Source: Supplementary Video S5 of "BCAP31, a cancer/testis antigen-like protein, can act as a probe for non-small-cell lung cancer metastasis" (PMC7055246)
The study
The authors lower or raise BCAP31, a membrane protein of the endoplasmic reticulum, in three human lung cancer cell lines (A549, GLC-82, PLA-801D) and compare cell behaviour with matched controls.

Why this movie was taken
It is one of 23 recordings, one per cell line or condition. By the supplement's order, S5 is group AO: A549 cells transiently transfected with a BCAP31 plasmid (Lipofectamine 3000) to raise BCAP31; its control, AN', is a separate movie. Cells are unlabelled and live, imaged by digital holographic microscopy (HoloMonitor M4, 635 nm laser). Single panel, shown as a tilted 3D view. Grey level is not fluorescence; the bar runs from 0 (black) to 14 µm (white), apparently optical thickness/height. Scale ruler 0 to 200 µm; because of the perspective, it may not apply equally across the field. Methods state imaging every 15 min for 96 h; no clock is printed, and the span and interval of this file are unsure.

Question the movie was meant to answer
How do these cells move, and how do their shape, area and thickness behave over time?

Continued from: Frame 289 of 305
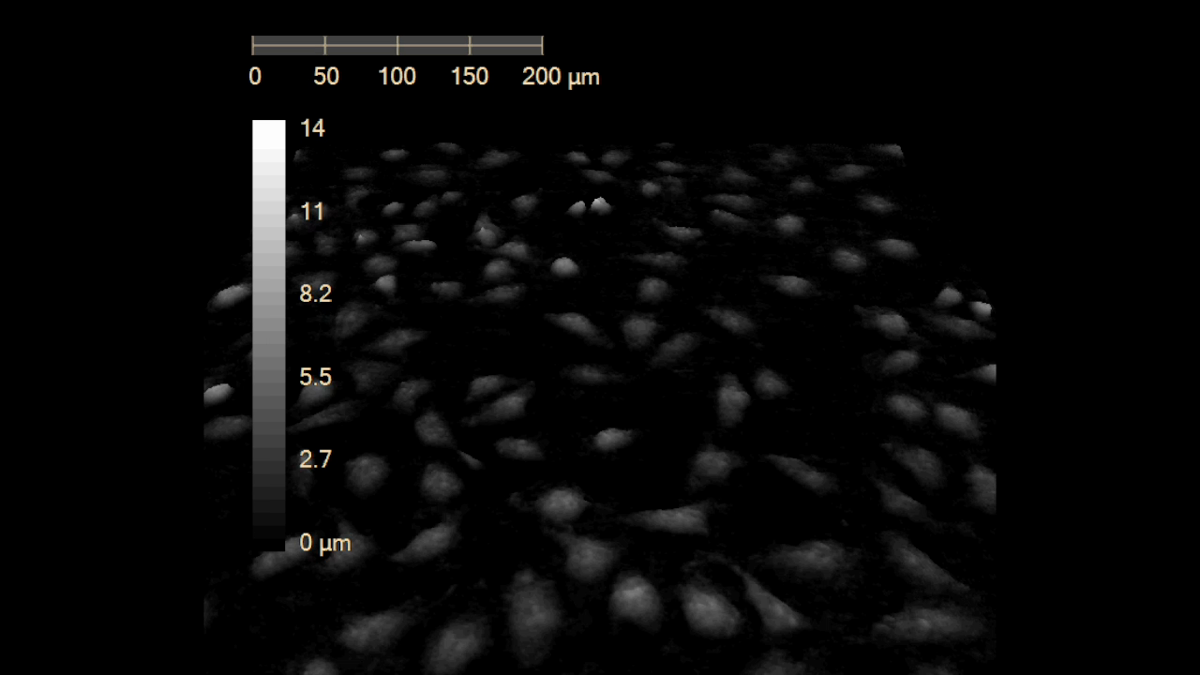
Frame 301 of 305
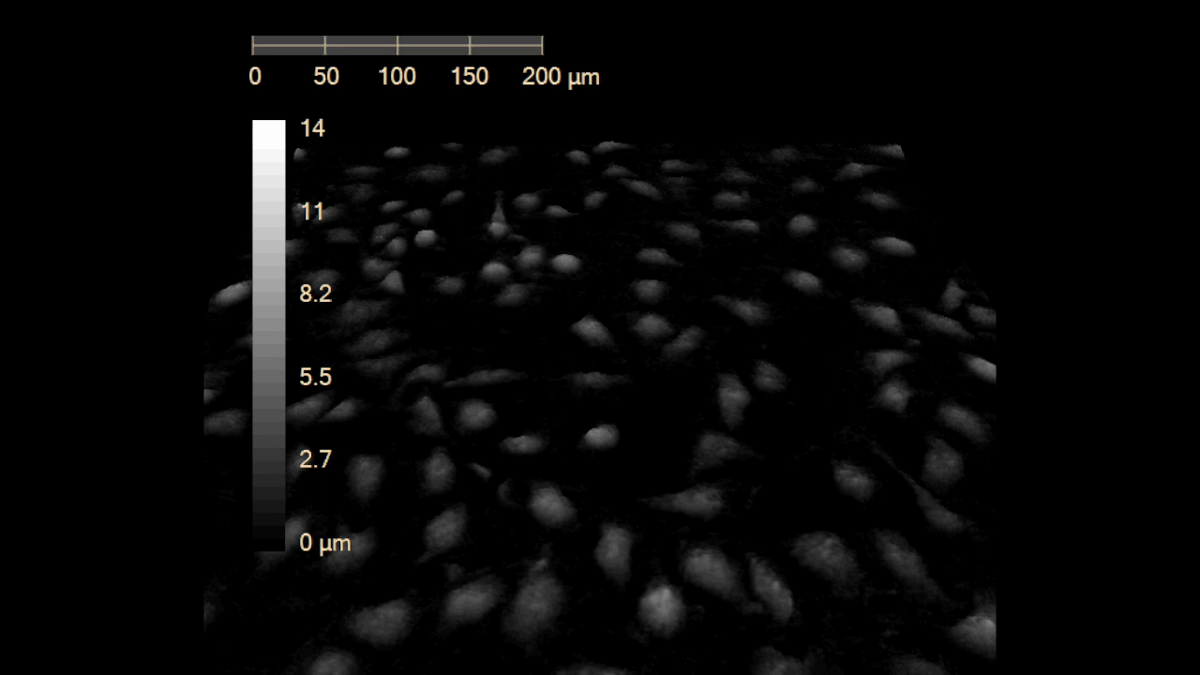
The two pairs of daughters from the last interval return to the spread state: the back-row pair drops from thick bodies to low, well-separated cells, and the right-edge pair flattens too, so adhesion recovers promptly in both. No new cell in view clearly rounds up to divide. The cropped left-edge candidate largely leaves the field, so its fate stays unknown. A foreground cell becomes more compact and slightly thicker, but contraction is as likely as mitotic entry.

Most other change is crawling. The tapered tip between two foreground cells withdraws and its owner elongates away, confirming brief contact. A mid-field pair lying side by side also parts, one member stretching into a spindle and the other rounding into a low oval. On the right, one cell draws out a long, thin tail, probably a rear still anchored as the body advances.

The small strip on the left is now isolated again, so my reading of it as a cell process is weaker; a shed remnant or debris is possible. The back-row spire is probably phase error.

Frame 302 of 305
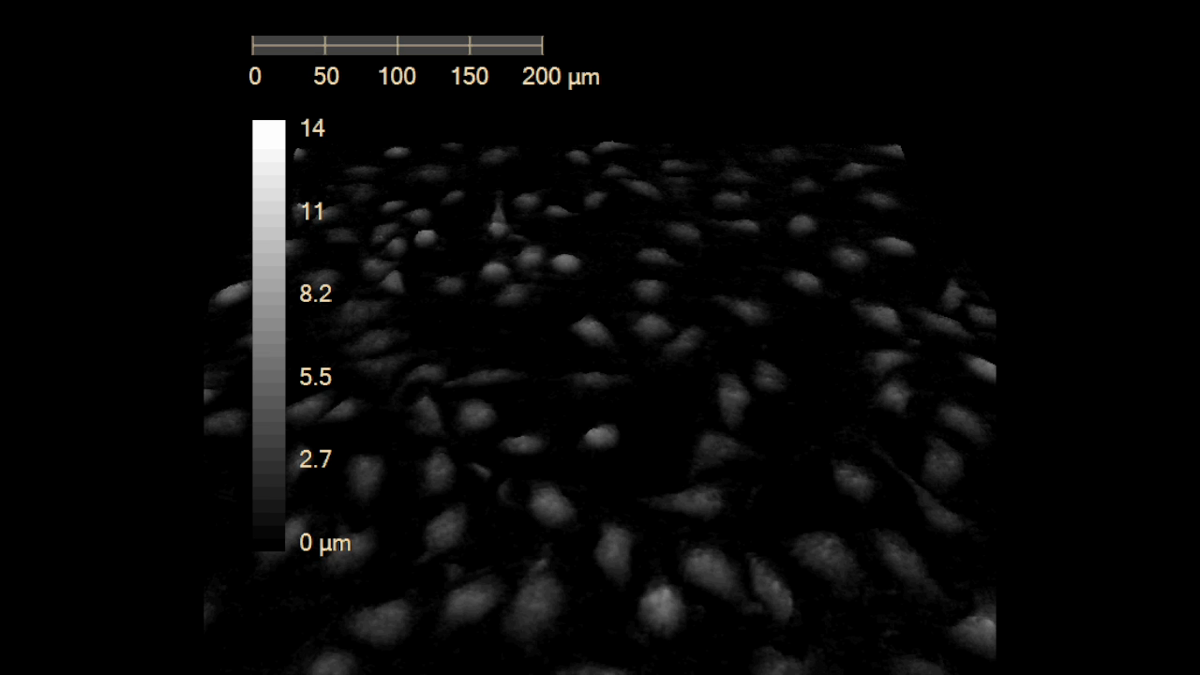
The cells show no visible change over this step: each keeps its position, outline and thickness, including the cell with the long thin tail on the right and the compact, moderately thick foreground cell. Each recorded image is held for six frames in this file, and this frame repeats the same recorded moment as the last, so the stillness should not be read as cells pausing or losing motility.

The step therefore cannot settle whether the compact foreground cell is contracting or entering mitosis, or whether the thin tail will detach. The population remains mostly low, attached and separately spread, with no cell clearly rounded to the top of the scale and no visible sign of widespread detachment or death. What raised BCAP31 contributes to this state cannot be judged from this field alone.

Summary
A549 cells alternate between a low, adherent, crawling state and a brief thick, round state at division. Cortical tension and loosened adhesions probably drive rounding; renewed adhesion and actin protrusion then flatten the daughters. The file holds 51 distinct images, each repeated for six frames.

At frame 1 the culture is sparse, with thick pairs that later behave as new daughters. About thirty divisions follow: back-row and far-edge cells by 19–37, a large creased cell by 67, a cropped foreground cell by 127, neighbouring back-row cells by 157, three cells together by 175–193, and more by 235, 259, 265 and 289. Daughters usually part and flatten, some much later than their sisters. Between divisions, cells crawl individually, extend and withdraw tails, and form short-lived contacts. Cell number rises about 1.25-fold, mainly through division, though some cells enter at the edges. No death is clearly seen, and no new cell rounds up after 289.

The growth suggests the timing. Untreated A549 cells double in about 24 h [PMC7781920], so images 15 min apart (about 12.5 h in all) fit; 96 h would predict far more cells.

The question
The movie answers this partly. Movement is mostly individual: over ten images, cells move about 14 µm net (depth scale estimated), with a common drift of only a few micrometres that may be the stage. Neighbours touch and part (frames 37, 103, 247–259, 289–301). Shape cycles among ovals, spindles, tailed forms and spheres. At mitosis thickness rises as footprint shrinks: one cell goes from about 4.5 to 12 µm as its apparent footprint falls by about 40% (241–247), and daughters then lower and widen. Non-dividing cells also contract and re-spread moderately (277–289). Typical peak thickness falls from about 4.9 to 4.1 µm, mostly in the first half. The control AN' (4.5 to 3.7) and untreated A549 (5.8 to 4.5) fall too, so this probably reflects spreading, smaller cells after division or a background shift, not BCAP31. AN' also gains cells at a similar rate (about 1.3-fold) and moves similarly. One field each, without expression data, cannot exclude a small effect.

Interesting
First, sisters often re-spread unequally. One foreground daughter stayed compact until about frame 55 and was clearly low and tapered by 67; the creased and peaked cells' daughters also differed (49–67, 127–175). At least one AN' pair does the same, so raised BCAP31 is not required. Unequal inheritance of adhesions or local substrate could explain it; the cause is a guess. Track sister pairs with labelled paxillin and tagged BCAP31.

Second, pits appear and fade in cells that stay attached (1–103, 175–223). AN' has a ringed pit too, so they are not specific to the BCAP31 plasmid; transfection itself remains possible. They could be ER-derived or endocytic vacuoles, or gaps in thin lamella. Reversibility is well supported, identity is not. Image an ER marker, a fluid-phase dye and a membrane label, with mock and untransfected cells.

Third, nearby cells sometimes divide close together (127–157, 175–193). With about thirty divisions over fifty steps, three in one step is expected roughly once by chance, so timing alone is weak evidence of shared ancestry. Lineage tracking against randomised division times would test it.

